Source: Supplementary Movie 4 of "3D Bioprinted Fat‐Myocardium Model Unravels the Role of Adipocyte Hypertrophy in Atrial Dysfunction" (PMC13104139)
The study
The authors bioprint human adipocytes, derived from adipose stromal cells, as a gelatin-collagen hydrogel ring, and print atrial cardiomyocytes derived from human induced pluripotent stem cells (a-iCMs) into its centre. Adipocytes are either lean (Adi) or made hypertrophic, obese-like, with palmitate (OAdi). They then compare cardiomyocyte function between cultures.

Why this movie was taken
It is a calcium recording of spontaneously active a-iCMs co-cultured with palmitate-treated adipocytes (3D OAdi a-iCM) at day 5 of co-culture. Green is the calcium-sensitive dye Fluo-4 AM, brighter when calcium rises. Single panel, widefield fluorescence microscope (Axio Observer.Z1), recorded in real time for 30 s; the methods give a 30 ms exposure. No scale bar, clock or labels are visible in the first and last frames, and no scale is stated. Individual bright spots are not identified. No lean or cardiomyocyte-only control is shown here.

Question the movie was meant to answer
How does the calcium signal of the a-iCMs behave over time in this co-culture?

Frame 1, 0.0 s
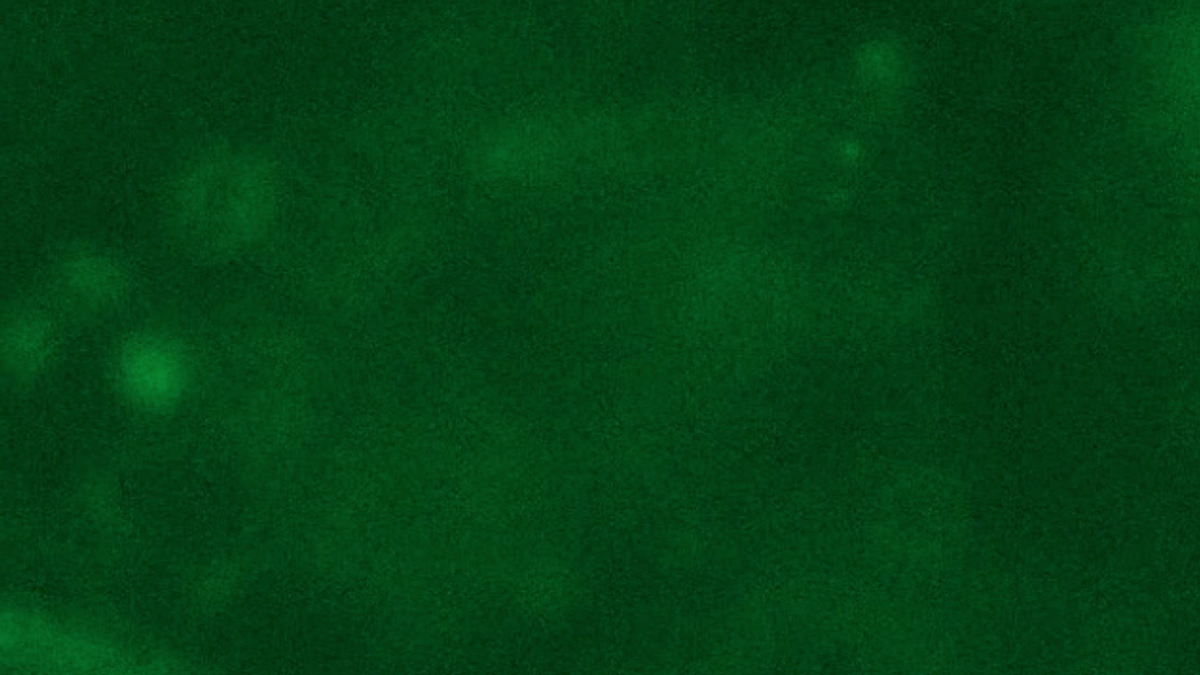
The cells being filmed are human atrial cardiomyocytes derived from iPSCs, held in a soft gelatin-collagen gel and surrounded by a printed ring of palmitate-loaded adipocytes. In cardiomyocytes generally, each spontaneous depolarisation opens L-type calcium channels, and the entering calcium triggers ryanodine receptors to release far more from the sarcoplasmic reticulum. SERCA and the sodium-calcium exchanger then clear it, so the cell relaxes. Gap junctions can spread the beat, making coupled cells rise together. Hypertrophic adipocytes can release fatty acids, adipokines and inflammatory signals that disturb calcium cycling or conduction. After five days of co-culture, the recording probes whether calcium transients are regular, how fast they rise and decay, and whether cells fire together.

At this instant, most of the cell layer reports low Fluo-4 signal, with only faint, broad patches in the central region, as expected if the cardiomyocytes are between transients, in diastole. One frame cannot exclude quiescent or weakly loaded cells. A few rounded bodies and a band at the field's edge are brighter; they could be cells with high resting calcium, dying cells, or adipocytes that took up dye. Out-of-focus light from the thick gel blurs cell borders, so coupling must be judged from timing.

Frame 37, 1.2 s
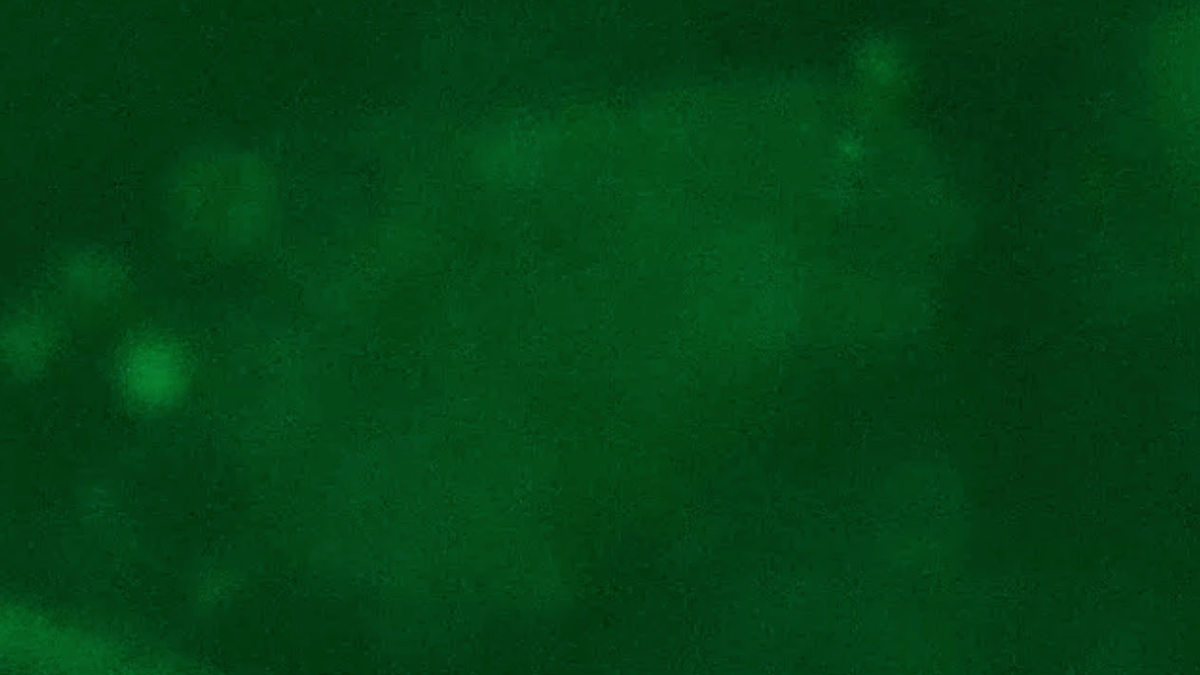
The central cardiomyocytes begin a calcium transient after roughly a second of rest, and the start is local. Fluo-4 signal is flat until 0.8 s; at 1.0 s one small site in the interior, midway between the inner cluster and the rounded bodies, brightens alone, and by 1.2 s most of the mass has risen faintly. This favours diastole over quiescence for the low signal at the start, at least in this region.

A rise within about 0.2 s fits an action potential opening L-type channels and triggering sarcoplasmic reticulum release, although these frames cannot separate the two calcium sources. Cells at the early site may be pacing the others, or may simply release calcium sooner during late diastole. The rest then brightens within one 0.2 s sampling step, suggesting gap-junction coupling, although scattered light may exaggerate the extent.

The rounded bodies and the edge band hold steady, so they are not joining this event; they are probably non-beating cells or dye-retaining debris. Whether this is the peak or only the upstroke is still open.

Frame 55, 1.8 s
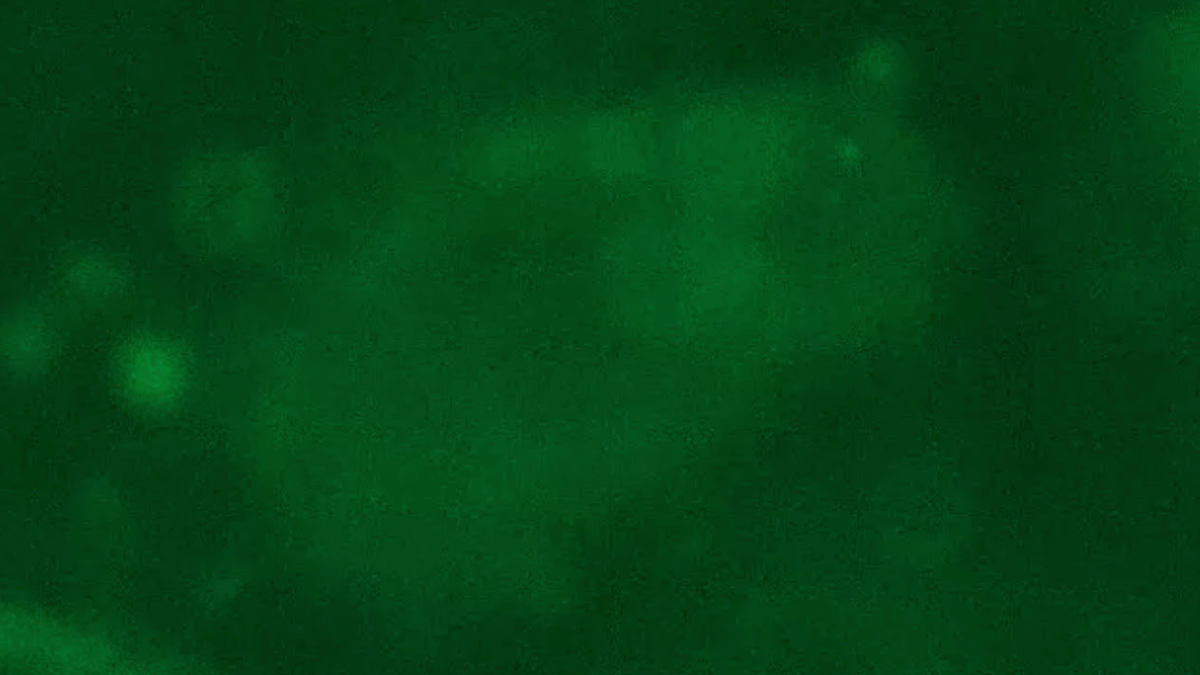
The cardiomyocyte aggregate fires one full calcium transient and is now clearing it. The rise already under way at 1.2 s was the first part of this upstroke: Fluo-4 signal peaks across the whole mass by 1.4 s, then falls steadily, and at 1.8 s roughly 40 to 70% of the rise remains, depending on region. Against that peak, the interior beside the inner cluster had made about half of its rise at 1.2 s, but the outer lobes only about a quarter. Activation or release therefore leads in the interior, by less than the 0.2 s between images.

The fast rise and slower fall fit synchronised calcium release followed by removal through SERCA and the sodium-calcium exchanger. A short lead followed by near-simultaneous peaks suggests the cells are electrically coupled.

The upper margin and an inner cluster stay brighter as the interior dims: each keeps about two thirds of its own rise at 1.8 s, against about 40% in the interior. Thicker packing would scale the signal without slowing its fall, so slower local clearance or a longer release is likelier. The rounded bodies do not join in, supporting their being non-beating. Without a control, any palmitate effect on decay remains unknown.

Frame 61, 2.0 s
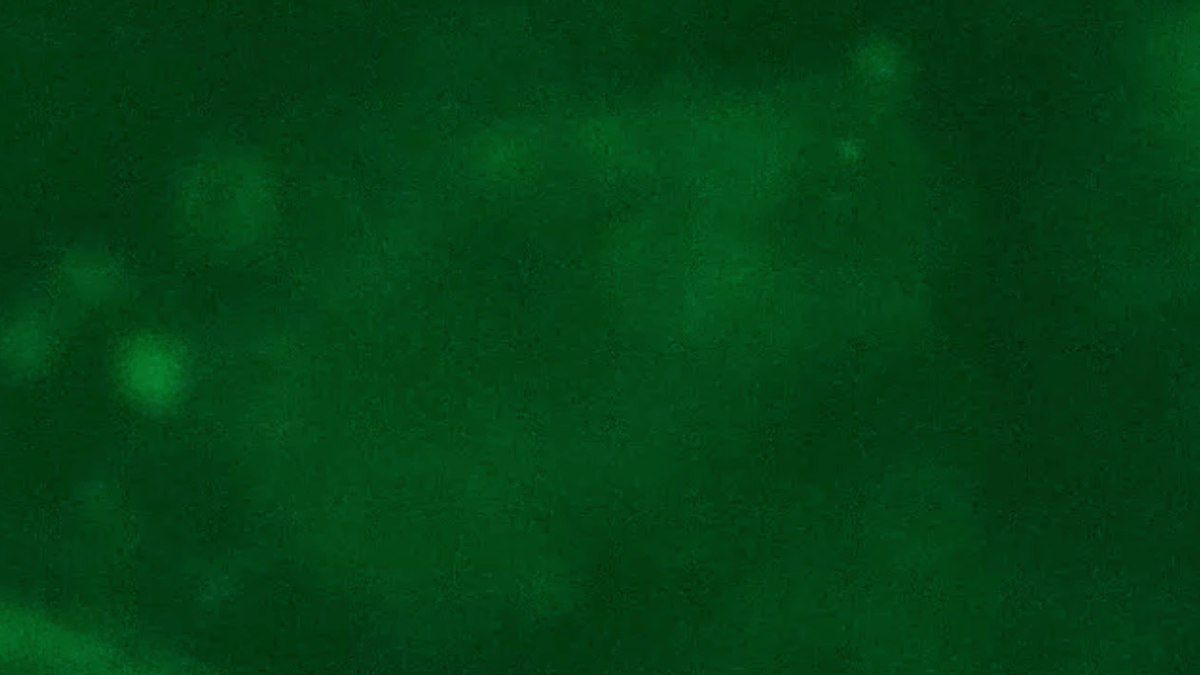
The cardiomyocytes are finishing calcium removal and returning toward diastole, about 0.8 s after the signal first rose across the mass. By 2.0 s Fluo-4 signal in the interior is only about a tenth of its rise above rest, so the aggregate's outline nearly merges with the surroundings and the inner cluster and upper margin remain faintly visible. Cytosolic calcium is probably being pumped back into the sarcoplasmic reticulum by SERCA and expelled by the sodium-calcium exchanger, restoring the store for another release.

Removal looks stepped because a fresh image arrives only every 0.2 s. Across those images the fall is progressive: the interior is half recovered about 0.6 s after the first rise, the inner cluster and upper margin about 0.7 s.

Those two regions still hold about 40% of their own rise when the interior has lost almost all of its, which supports slower clearance or longer release there over denser packing or heavier dye loading alone. The rounded bodies stay steady, so the fall is not bleaching or a lamp change. One transient cannot yet show rate or regularity.

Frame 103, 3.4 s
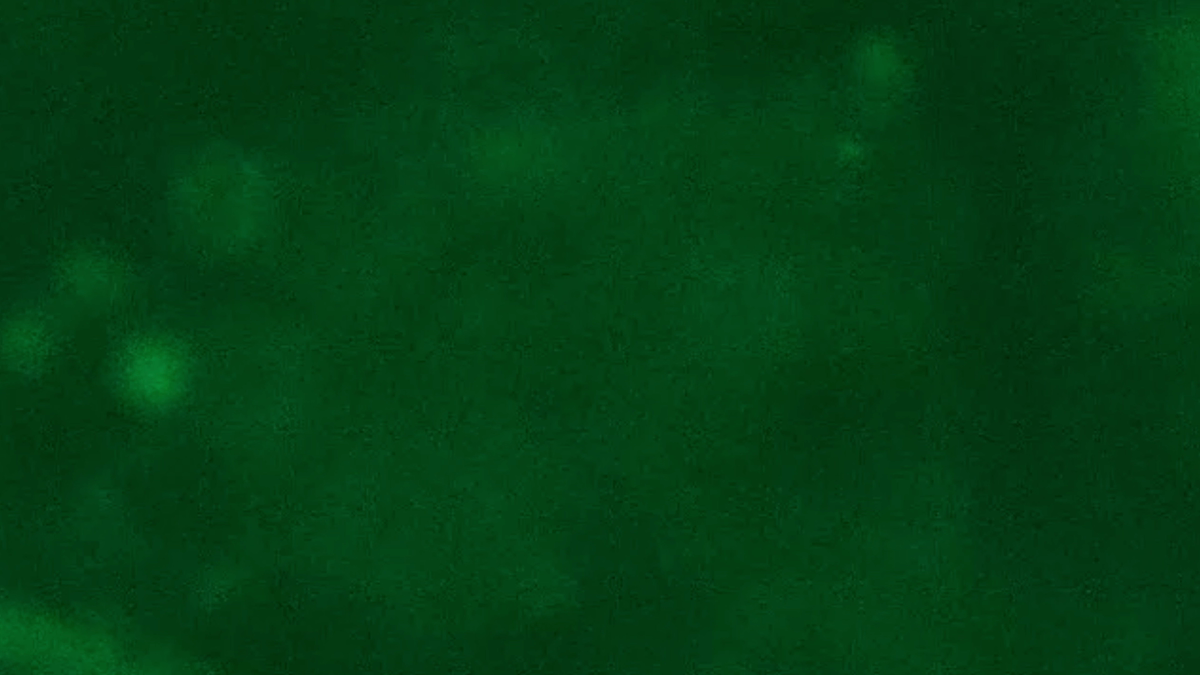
The cardiomyocytes complete calcium removal and then stay in diastole. The last Fluo-4 signal in the inner cluster and along most of the upper margin fades between 2.0 and about 2.5 s. Clearance there therefore ends about 1.2 s after the first broad rise, some 0.2 to 0.4 s later than in the interior. Because the inner cluster sinks almost to the level of its surroundings, heavier dye loading alone explains its lingering signal poorly; a larger transient or slower removal fits better. One small spot on the upper margin persists and probably reflects resting dye signal.

Diastole is quiet across most of the mass until 3.4 s, when the same small interior site that led the first beat brightens alone. This could be early local calcium release or the first cells of another beat.

No second whole-mass rise comes within 2.2 s of the first, and a transient this long would not slip between samples. If beating is regular, the rate is below about 27 per minute. Pacemaking in such cells generally relies on funny current and calcium-driven sodium-calcium exchange; slow drive could prolong this pause, but a palmitate effect cannot be inferred without a control.

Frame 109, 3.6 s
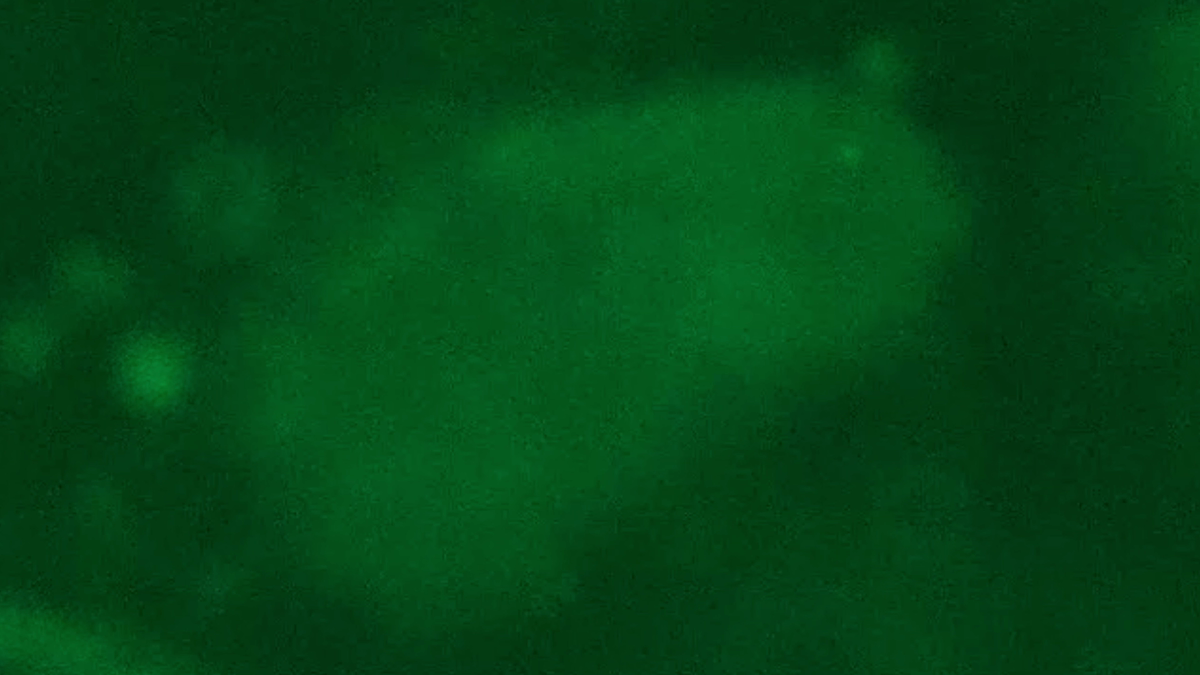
The cardiomyocyte aggregate fires a second calcium transient, so it is pacing itself spontaneously. After the local rise at 3.4 s in the interior, Fluo-4 signal jumps across the whole mass by 3.6 s, already close to its peak. This upstroke comes about 2.4 s after the first, an instantaneous rate near 25 per minute, with roughly half the interval spent at resting calcium. One interval cannot establish regularity.

The same territory responds again, including the inner cluster and upper margin, and again the interior site brightens first, about 0.2 s ahead of the rest. That repeat makes it the likely place where these beats start, with the impulse probably spreading through gap junctions and each cell releasing its own sarcoplasmic reticulum calcium. The spread itself is too fast to follow at five images a second.

The rise reached by 3.6 s is about as large as that of the first beat, so the stores refilled enough during the pause. The rounded bodies and edge band again fail to brighten.

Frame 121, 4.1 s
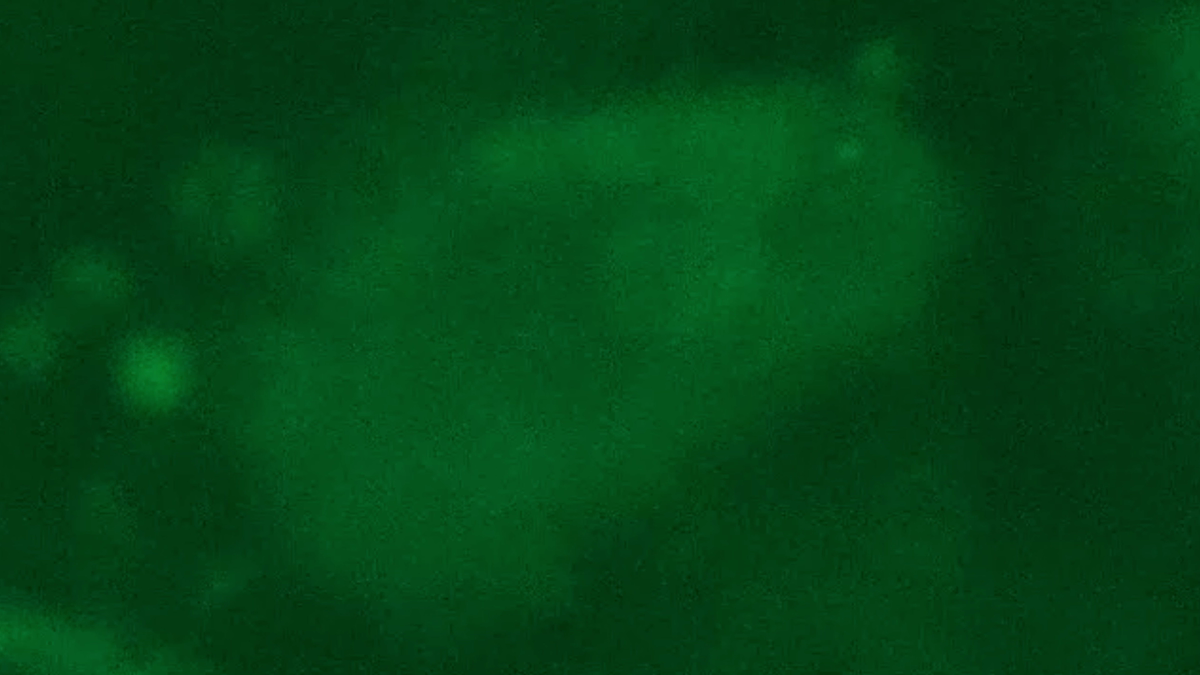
The cardiomyocyte aggregate passes the peak of its second transient and is partway through clearing calcium. Fluo-4 signal stays near its maximum until about 3.8 s, dims modestly by 3.9 s and falls further by 4.1 s, yet the whole mass still stands above its surroundings. About half a second after the upstroke, calcium is therefore still well above rest, much as it was at a similar point in the first beat. This fast rise and slower fall fit brief release followed by continuing removal, probably mainly by SERCA with help from the sodium-calcium exchanger.

The interior beside the inner cluster dims most: it keeps about two thirds of its rise at 4.1 s, while the cluster and upper margin keep about 85%. The repeat points to a stable regional difference rather than chance. Thicker packing would raise brightness without changing how fast it falls, so slower removal or a slightly longer release in those cells is the better explanation.

The rounded bodies do not follow the decline, so it is not bleaching.

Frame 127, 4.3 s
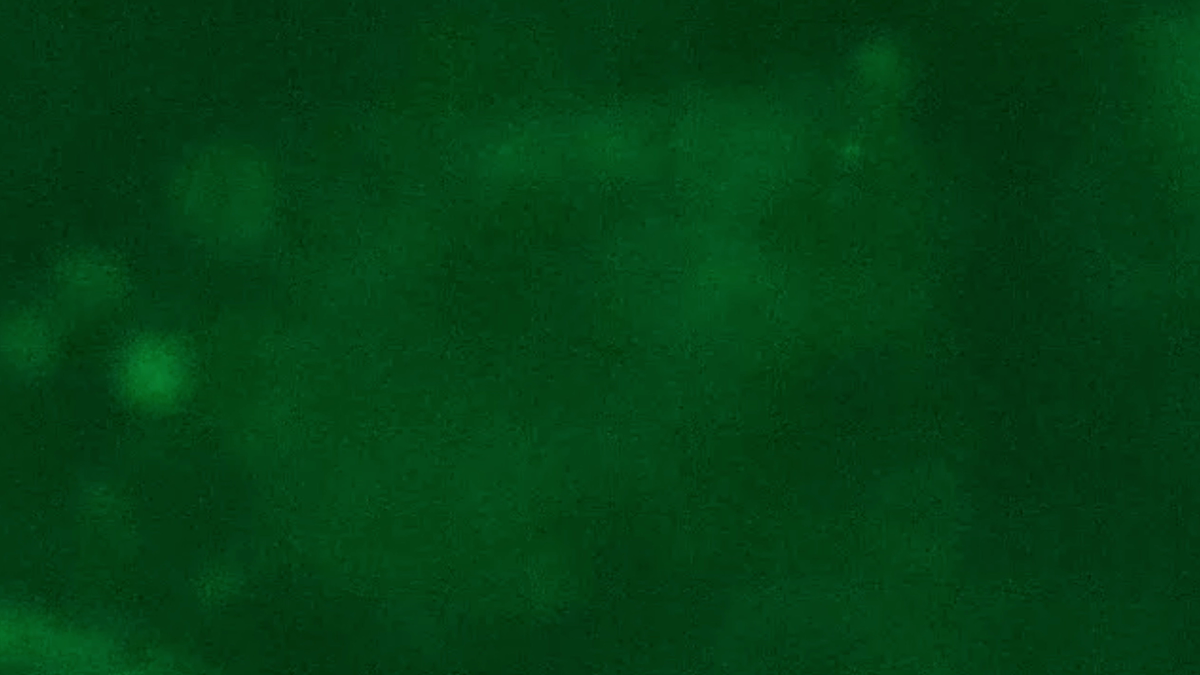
The cardiomyocyte aggregate has now removed most of the calcium from its second transient and is close to diastole, about 0.7 s after the upstroke. Fluo-4 signal falls across the whole mass by 4.3 s, to within a tenth of its rise in the interior, leaving about a third in the inner cluster and along the upper margin. The first beat reached a similar stage about 0.6 s after its peak, so the two clearance phases match within the 0.2 s sampling. That fits cells whose removal, probably mainly by SERCA and the sodium-calcium exchanger, works at much the same pace from beat to beat.

The last step is abrupt because images arrive every 0.2 s, but it is also the largest drop of this beat, so the fall is not a simple exponential: a short shoulder near the peak gives way to faster loss. Continued release while the cells stay depolarised could produce that shoulder.

The same two regions again stay brightest relative to their own peaks, supporting a stable local difference in calcium removal or release duration. The rounded bodies remain steady.

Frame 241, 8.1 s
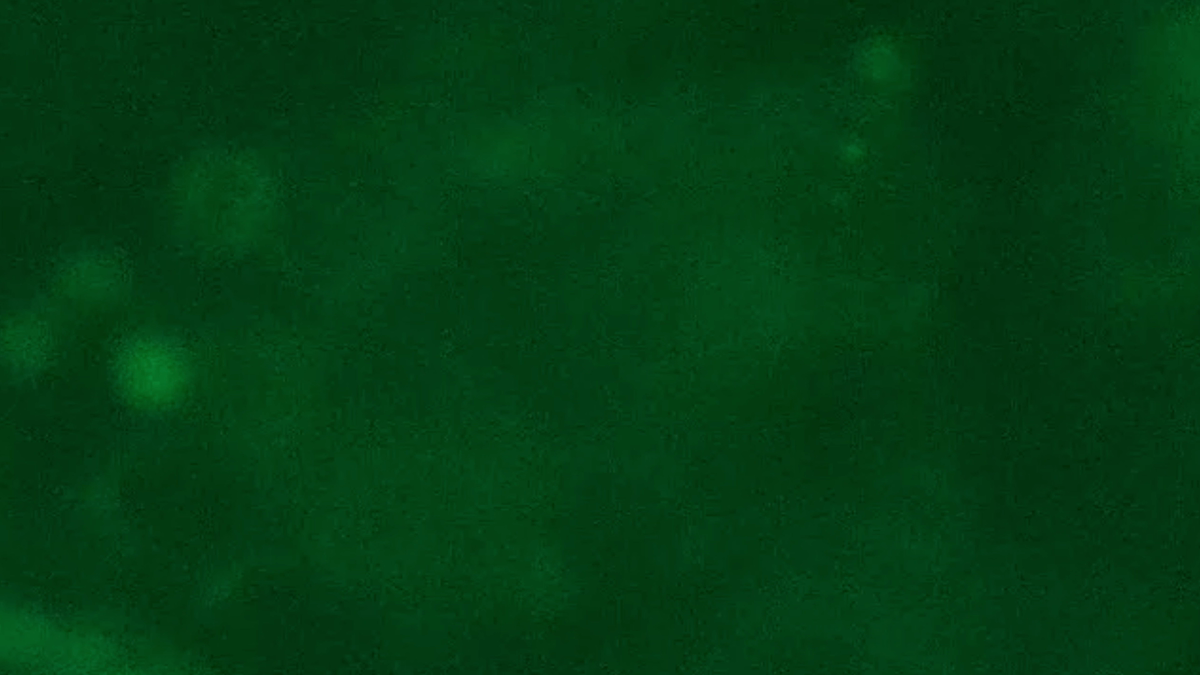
The cardiomyocyte aggregate finishes clearing its second transient and then falls into a long pause, so its rhythm is irregular. Fluo-4 signal in the inner cluster and upper margin sinks to near rest by 4.9 s, within about 1.3 s of the upstroke and compatible with the first beat. No whole-mass rise follows through 8.1 s. At 5.9 to 6.1 s, when a beat at the earlier pace would have been due, the early interior site lifts slightly, but barely above image noise, so a local release that failed to spread is only a possibility.

At least 4.5 s have now passed since the last upstroke, nearly twice the first interval of 2.4 s. The 25 per minute I gave at 3.6 s therefore describes only that one interval.

Pacemaker cells may be failing to reach threshold, or their impulse may not be reaching this aggregate; calcium imaging alone cannot separate these. The rounded bodies fade by only a few percent, which argues against bleaching or lost focus as the reason for the silence. Palmitate-treated adipocytes could contribute, but stem-cell-derived cardiomyocytes generally show beat-rate variability on their own [PMC6773847].

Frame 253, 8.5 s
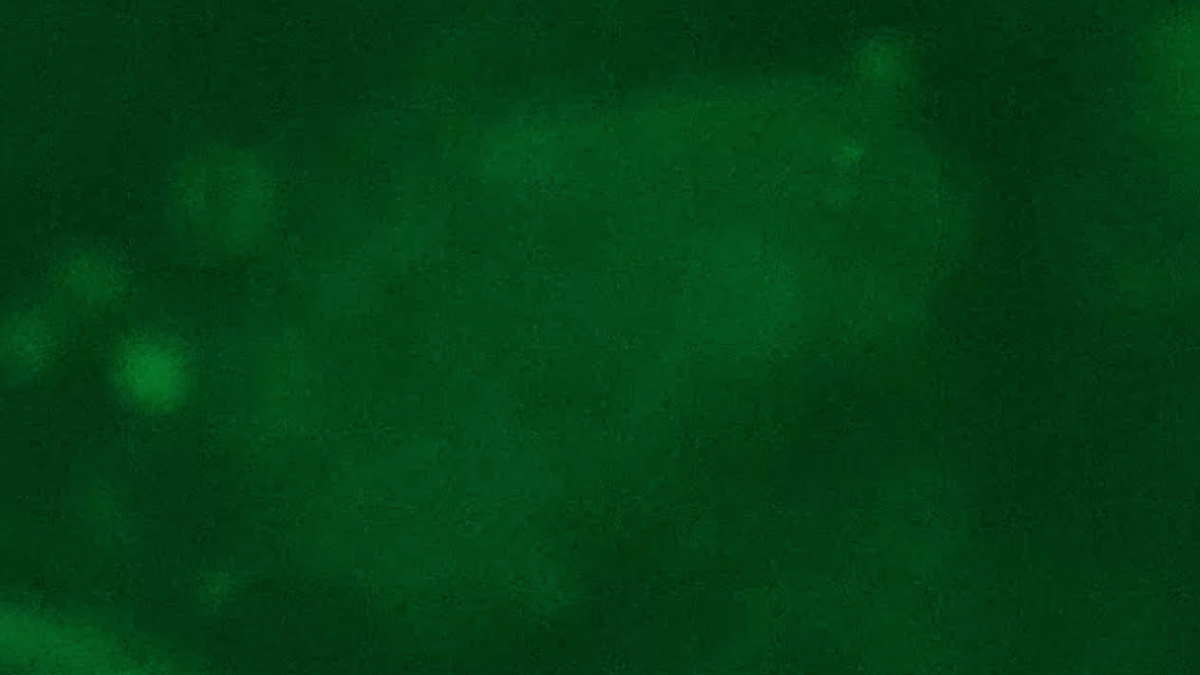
The cardiomyocyte aggregate ends its long pause by firing a third spontaneous calcium transient. Fluo-4 signal stays at its diastolic level through 8.4 s, then rises across the whole mass by 8.5 s, about 4.9 s after the second upstroke. The first interval was 2.4 s, so the instantaneous rate has dropped from about 25 to 12 per minute, and the irregular rhythm now rests on two complete intervals.

The same territory responds together, so coupling and releasable calcium stores survived the pause. This time no local rise is resolved in the image before, which may only mean that the beat began between images. Intermittent pacemaking or failed impulse delivery is likelier than lasting loss of excitability. A single dropped beat at the earlier pace would predict about 4.9 s, matching the measured gap within 0.2 s, so a skipped beat fits well, though two intervals cannot prove it.

Longer rest can let the sarcoplasmic reticulum refill more fully and enlarge the next release, but this may still be the upstroke, so amplitude cannot yet be compared. The rounded bodies stay steady.

